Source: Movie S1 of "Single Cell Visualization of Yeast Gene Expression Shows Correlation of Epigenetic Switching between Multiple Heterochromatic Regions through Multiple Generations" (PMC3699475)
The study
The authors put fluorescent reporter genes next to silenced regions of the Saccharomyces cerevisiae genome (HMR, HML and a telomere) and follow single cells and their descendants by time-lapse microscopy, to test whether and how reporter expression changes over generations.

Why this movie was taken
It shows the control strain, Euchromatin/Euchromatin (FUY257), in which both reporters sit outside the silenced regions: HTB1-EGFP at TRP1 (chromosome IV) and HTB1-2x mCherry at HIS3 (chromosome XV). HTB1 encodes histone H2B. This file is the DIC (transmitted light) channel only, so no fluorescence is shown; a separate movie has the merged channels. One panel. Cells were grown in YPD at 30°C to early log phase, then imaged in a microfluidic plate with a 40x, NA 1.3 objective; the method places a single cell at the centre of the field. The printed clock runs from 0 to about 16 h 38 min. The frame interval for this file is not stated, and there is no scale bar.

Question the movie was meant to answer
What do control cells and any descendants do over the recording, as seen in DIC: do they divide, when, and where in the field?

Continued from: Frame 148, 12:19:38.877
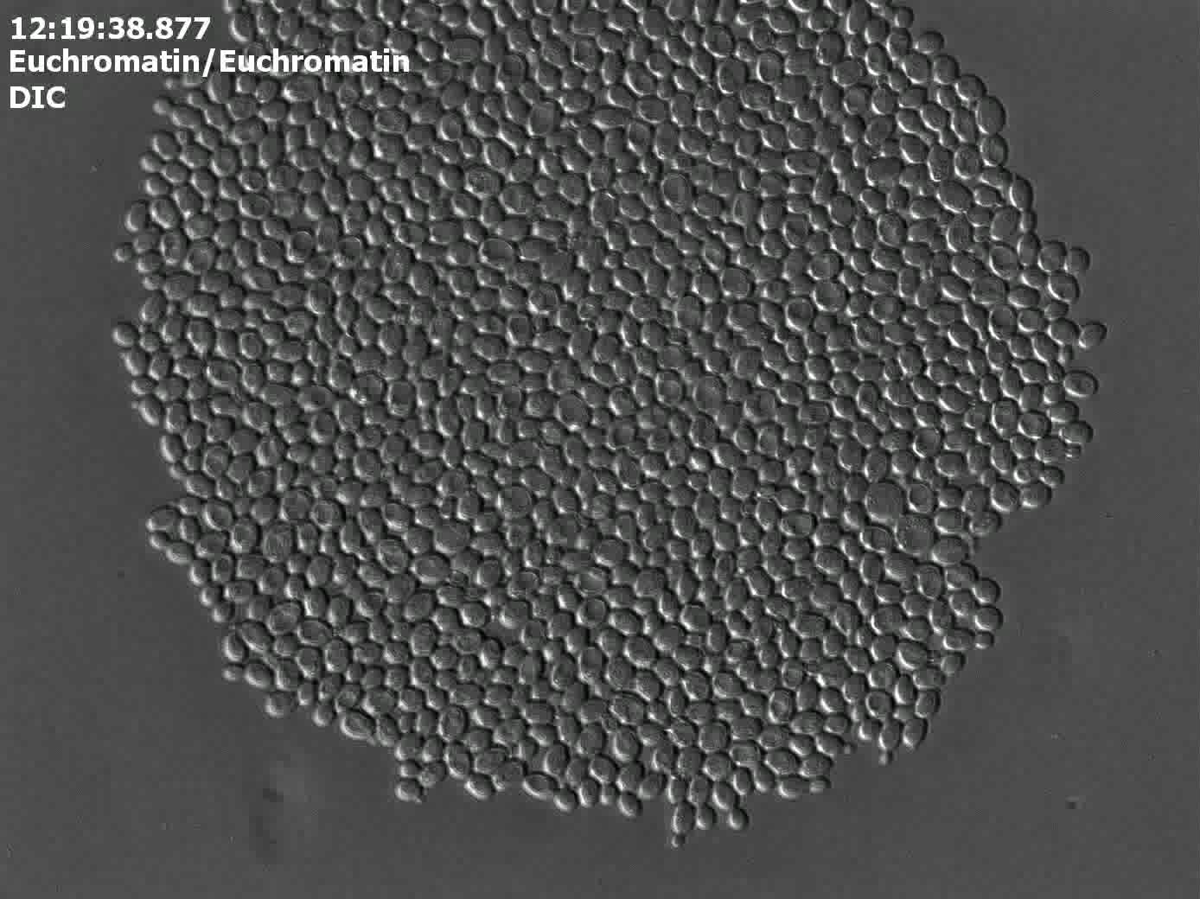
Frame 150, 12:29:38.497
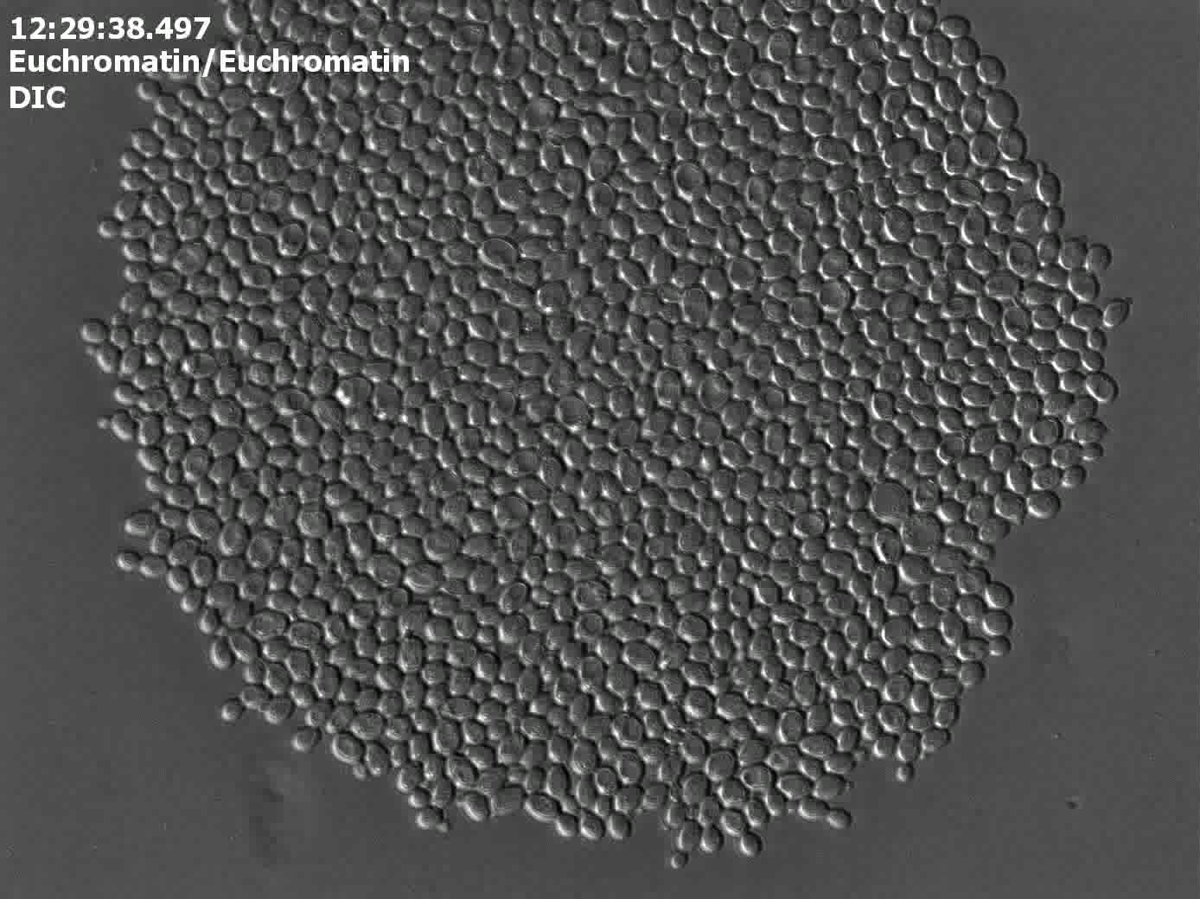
The clone keeps expanding at its established rate. Its width grows by about 5% in 10 minutes, leaving aside newly projecting buds, or roughly 10% in area, which fits a doubling in 75 to 80 minutes. The interval is too short to show any change in rate.

On the right flank, the outermost oval cell, unbudded at 12:19, carries a tiny bud at its outward tip by 12:29, so it has recently passed Start and focused secretion there. At the lowest tip, the small bud seen earlier enlarges clearly. These rim cells remain at different cycle stages.

Growth inside the clone also rearranges the rim. On the left, two projecting cells splay apart, and farther down some neighbours slide along the margin, opening a gap. Probably, pressure from growing neighbours overcomes weak adhesion, so notches can form as well as fill. This favours chance mechanics over failed division as the explanation for the notch beside the stalled mother and its bud, which remain joined.

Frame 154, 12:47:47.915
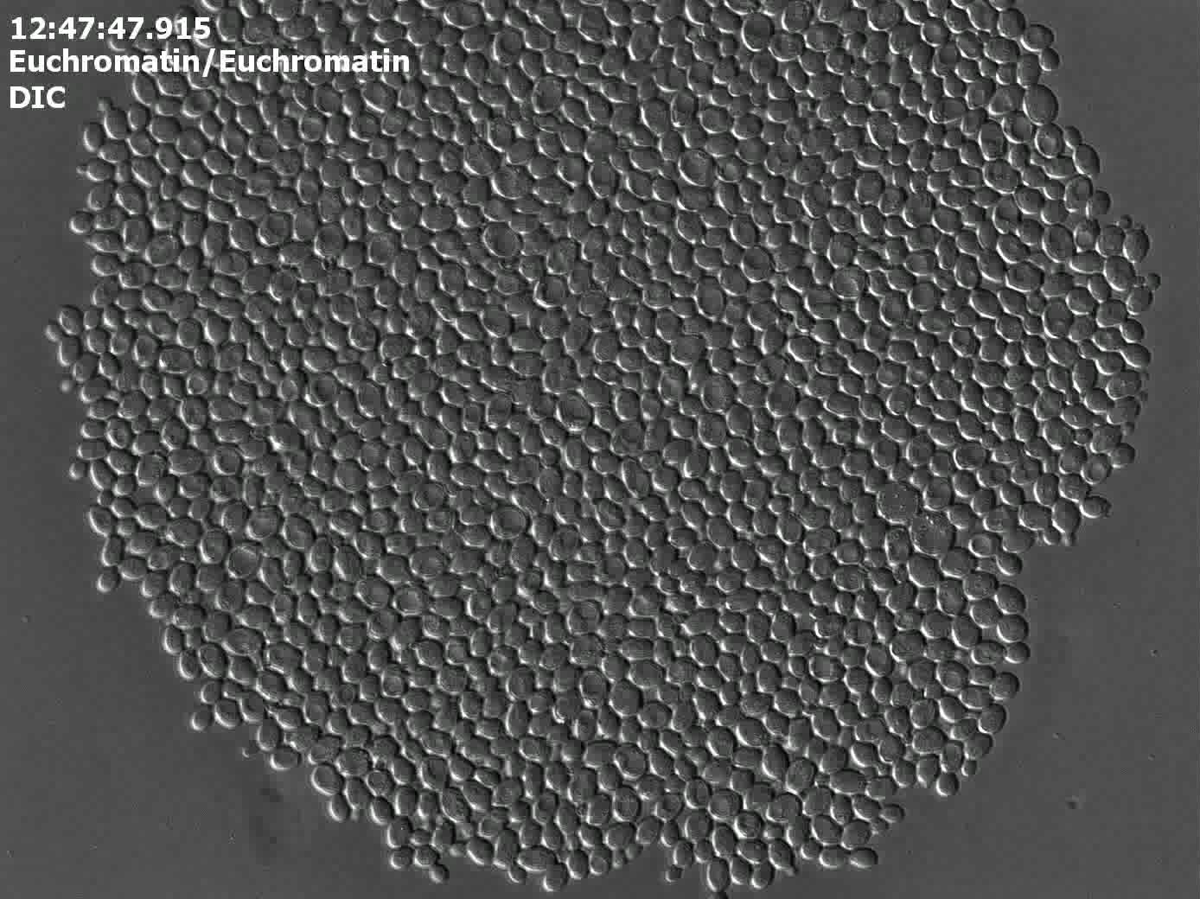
The clone continues to grow, and its descendants now press beyond the lower edge of the view as well as the top. Its width increases by about 6 to 7% in 18 minutes, slightly below the 8 to 9% expected from a 75 to 80 minute doubling. That shortfall is within the uncertainty of a ragged margin, so it does not establish slowing.

The left-hand gap between the two splayed cells closes within this interval: their neighbours slide into line as the margin advances about one cell width. Rim notches are thus transient, as expected when growth pressure keeps rearranging loosely attached cells. On the right flank, the tiny bud seen at 12:29 enlarges, consistent with continued secretion into the daughter. The budding cell at the lowest tip is carried to the image boundary.

The stalled mother and its oversized bud are still joined and now look granular inside. In the companion movie at 12:42 they keep one very large nucleus in the bud, and the H2B strand into the mother is plainer, so chromatin appears to lie across the neck without completing division. The granules could be vacuolar or a sign of declining health; DIC cannot decide.

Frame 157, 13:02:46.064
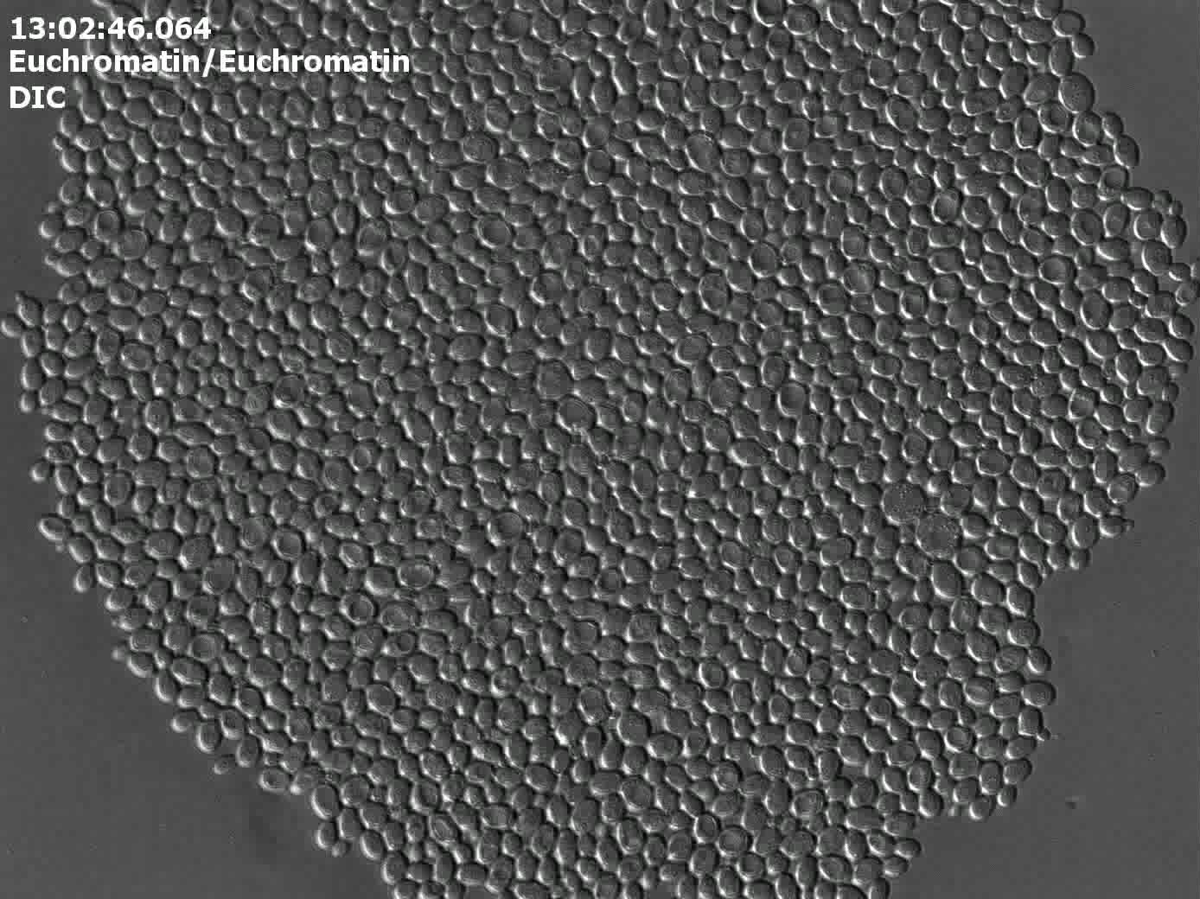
The clone keeps doubling at its established pace. Its width grows by roughly 7 to 8% in 15 minutes, or about 15% in area, matching a 75 to 80 minute doubling; the small shortfall in the last interval was therefore probably not a slowdown. If hidden cells keep pace, about 1,400 to 1,500 bodies now exist. Both flanks advance about one and a half cell widths and reach the image boundary, so width can no longer be relied on to report growth.

On the left rim, the upper of two projecting cells gains a small bud at its outer tip by about 12:57, showing recent passage through Start. Farther down, two small buds already present at 12:47 enlarge, consistent with continued polarised secretion.

The stalled mother and its oversized bud remain joined and granular, while the rim moves farther from them. Division of their neighbours, not their own, probably builds that intervening tissue. The notch nearby persists.

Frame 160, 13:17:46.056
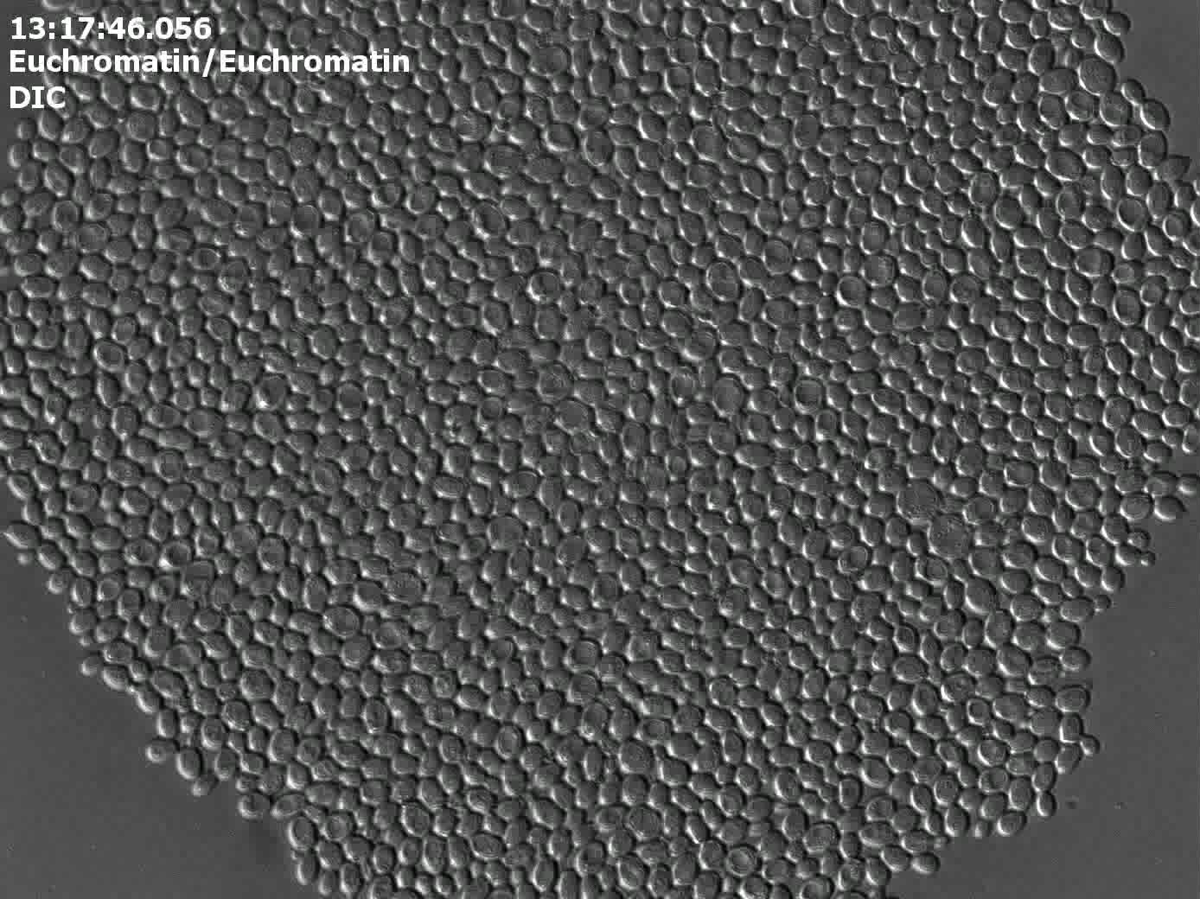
The clone is still growing, but its left and right edges now pass out of view, so full width no longer measures the rate. Two budded rim cells followed on opposite flanks move about 5% farther apart in 15 minutes, a little less than the roughly 7% expected, but cells across the whole visible clone spread apart by about 13% in area, which is the established doubling of roughly 80 minutes. One cell pair can lag because growth pressure is probably relieved unevenly around the colony. At this rate the clone would hold about 1,600 to 1,700 bodies, many of them hidden.

On the lower-left rim, a tiny bud appears by about 13:12 beside a projecting pair of cells, marking recent passage through Start, while buds farther along enlarge slightly.

The stalled mother and its oversized bud are carried outward by about half a cell width, still joined and granular. The notch nearby looks shallower as neighbours push into it, further support for rim mechanics as its cause.

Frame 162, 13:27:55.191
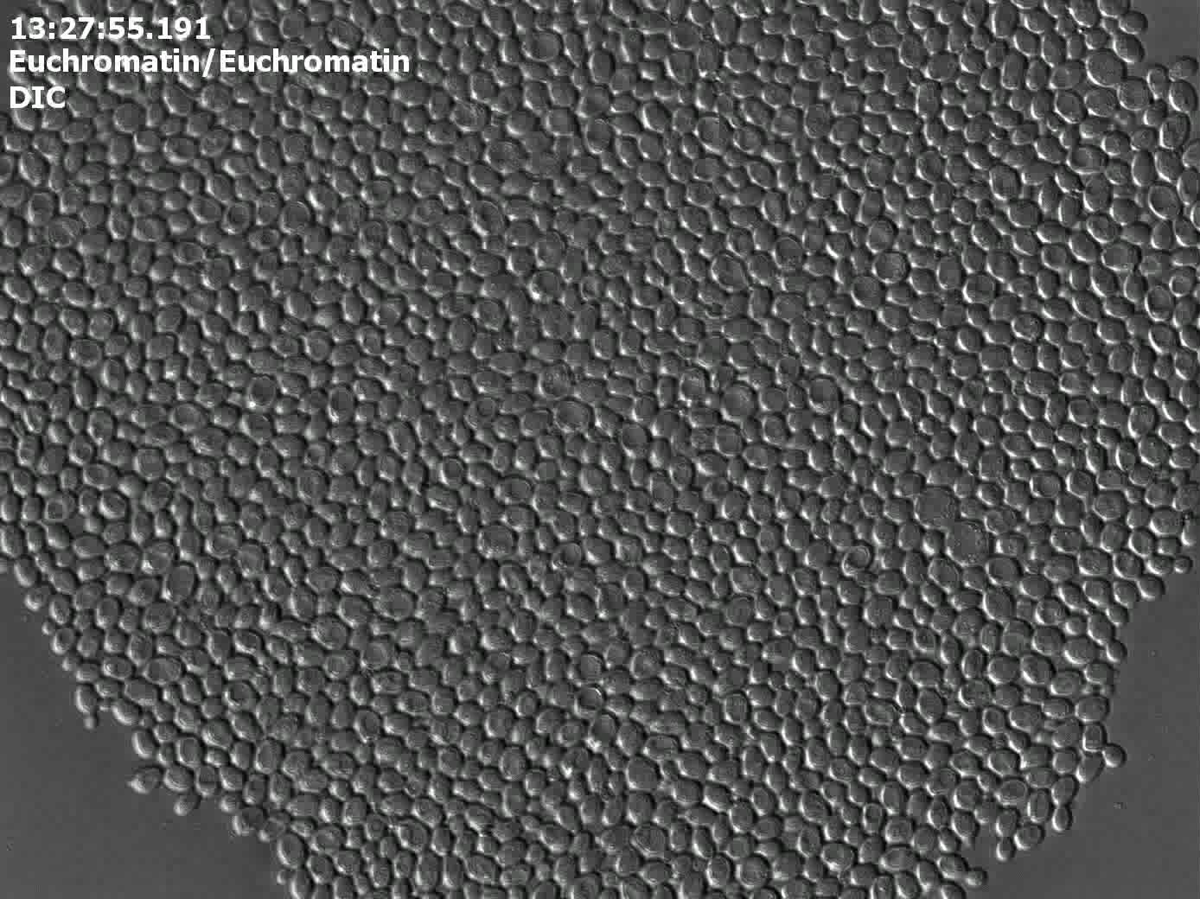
The clone keeps expanding at its established pace. Two budded rim cells low on opposite flanks move about 4% farther apart in 10 minutes, close to the 4 to 5% expected from a 75 to 80 minute doubling, and each is carried outward by about one cell width. Growth pressure relieved unevenly around the colony therefore explains small differences between cell pairs better than nutrient limitation. If hidden cells keep pace, the clone holds about 1,750 to 1,850 bodies.

On the lower-left rim, a projecting cell shows a tiny bud by 13:22 that is still small at 13:27. Its neighbour farther along becomes pointed and then carries a small outward bud. Both have probably just passed Start and focused secretion at one cortical site.

The stalled mother and its oversized bud move outward together by about one cell width, still granular and unseparated. In the companion movie at 13:22, the bud's nucleus is among the largest in the field and a strand still extends toward the mother. The rim beside them becomes smoother as neighbours fill the notch, while a small gap opens lower down, consistent with continual mechanical rearrangement.

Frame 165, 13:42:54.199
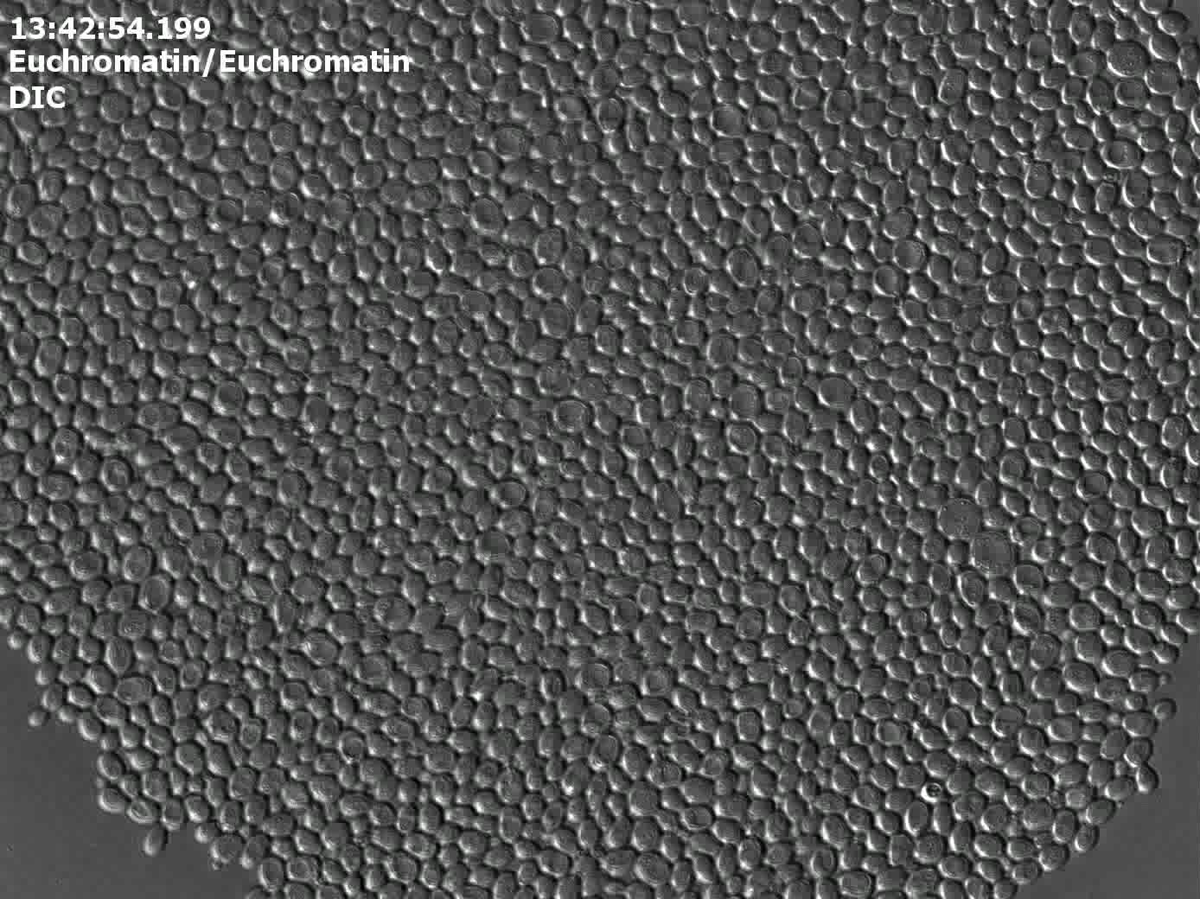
The clone keeps doubling at its established pace. The two budded rim cells followed low on opposite flanks move about 8% farther apart in 15 minutes, slightly more than the roughly 7% expected from a 75 to 80 minute doubling, so nothing suggests nutrient limitation. If hidden cells keep pace, the clone now holds about 2,000 bodies.

On the lower-left rim, the projecting cell that gained a tiny bud at 13:22 now carries a larger, rounder one, consistent with continued secretion into the daughter. Its pointed neighbour swings against the margin by 13:37, turning its tip toward the cell above; the small bud remains there at 13:42, tucked between the two. Tissue pressure thus reorients a budding cell without visibly interrupting the bud.

The gap that opened low on the right flank closes within 10 minutes as neighbours are pressed together. The stalled mother and its oversized bud are carried outward by about one cell width, still joined and granular, so they appear to be passengers in growth driven by their neighbours.

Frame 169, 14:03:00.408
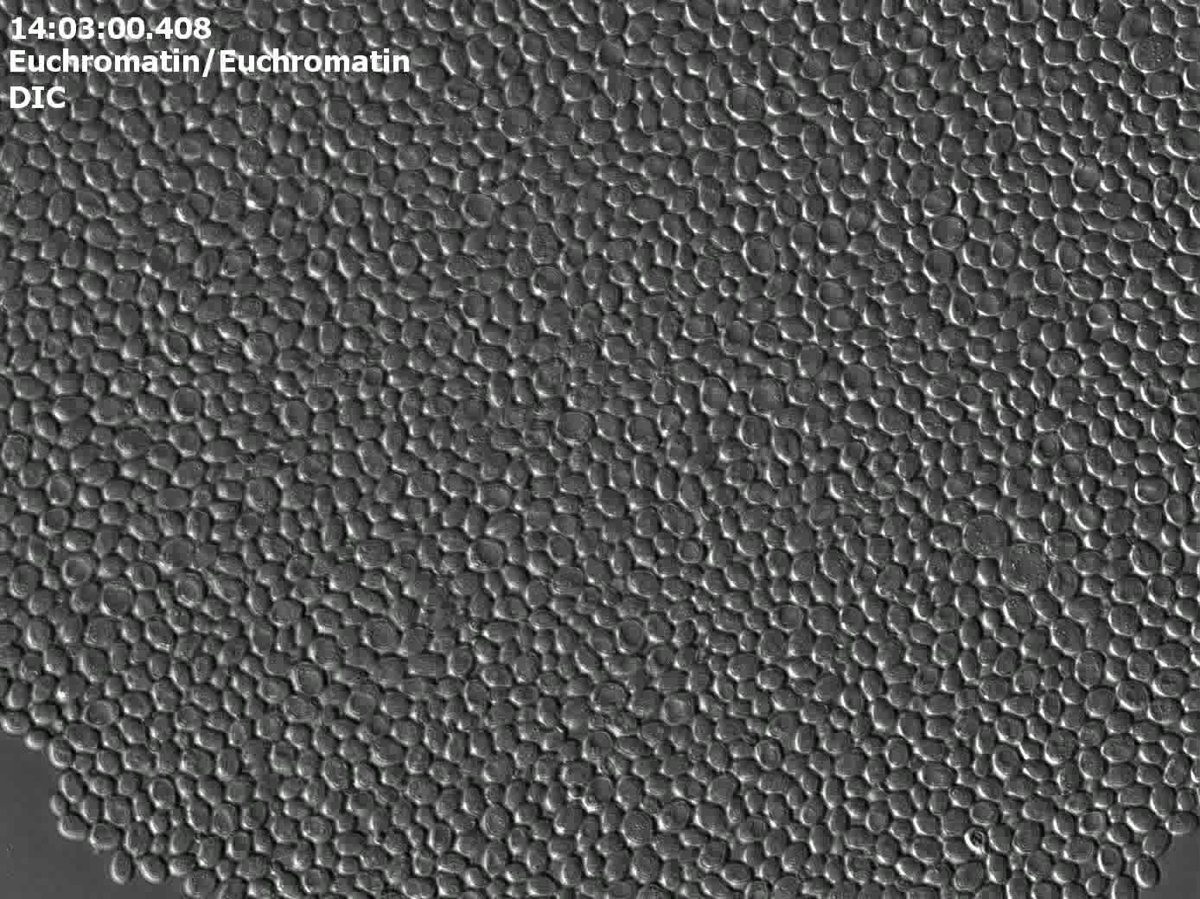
The clone keeps doubling at its established pace, and tissue well inside the rim still takes part. A small, sharply refractile body near the lower margin serves as a landmark: over 20 minutes it moves about 10 to 11% farther from the stalled mother and bud, against the 9 to 9.5% expected. Division and bud growth among the cells between them probably supply that stretch. If hidden cells keep pace, the clone holds about 2,350 to 2,400 bodies. The landmark may be a dead or dying cell, but DIC cannot tell; it is simply carried outward by nearly two cell widths.

On the lower-left rim, the margin advances one and a half to two cell widths and neighbours close around projecting cells. The lower-right margin has almost left the view, so rim buds are becoming hard to follow.

The stalled mother and bud move outward about one cell width, still joined after more than four hours in the budded state. Other large cells stand out, for example near the upper right, but in the companion movie such cells have large vacuoles and ordinary nuclei, so size alone does not mark the arrest.

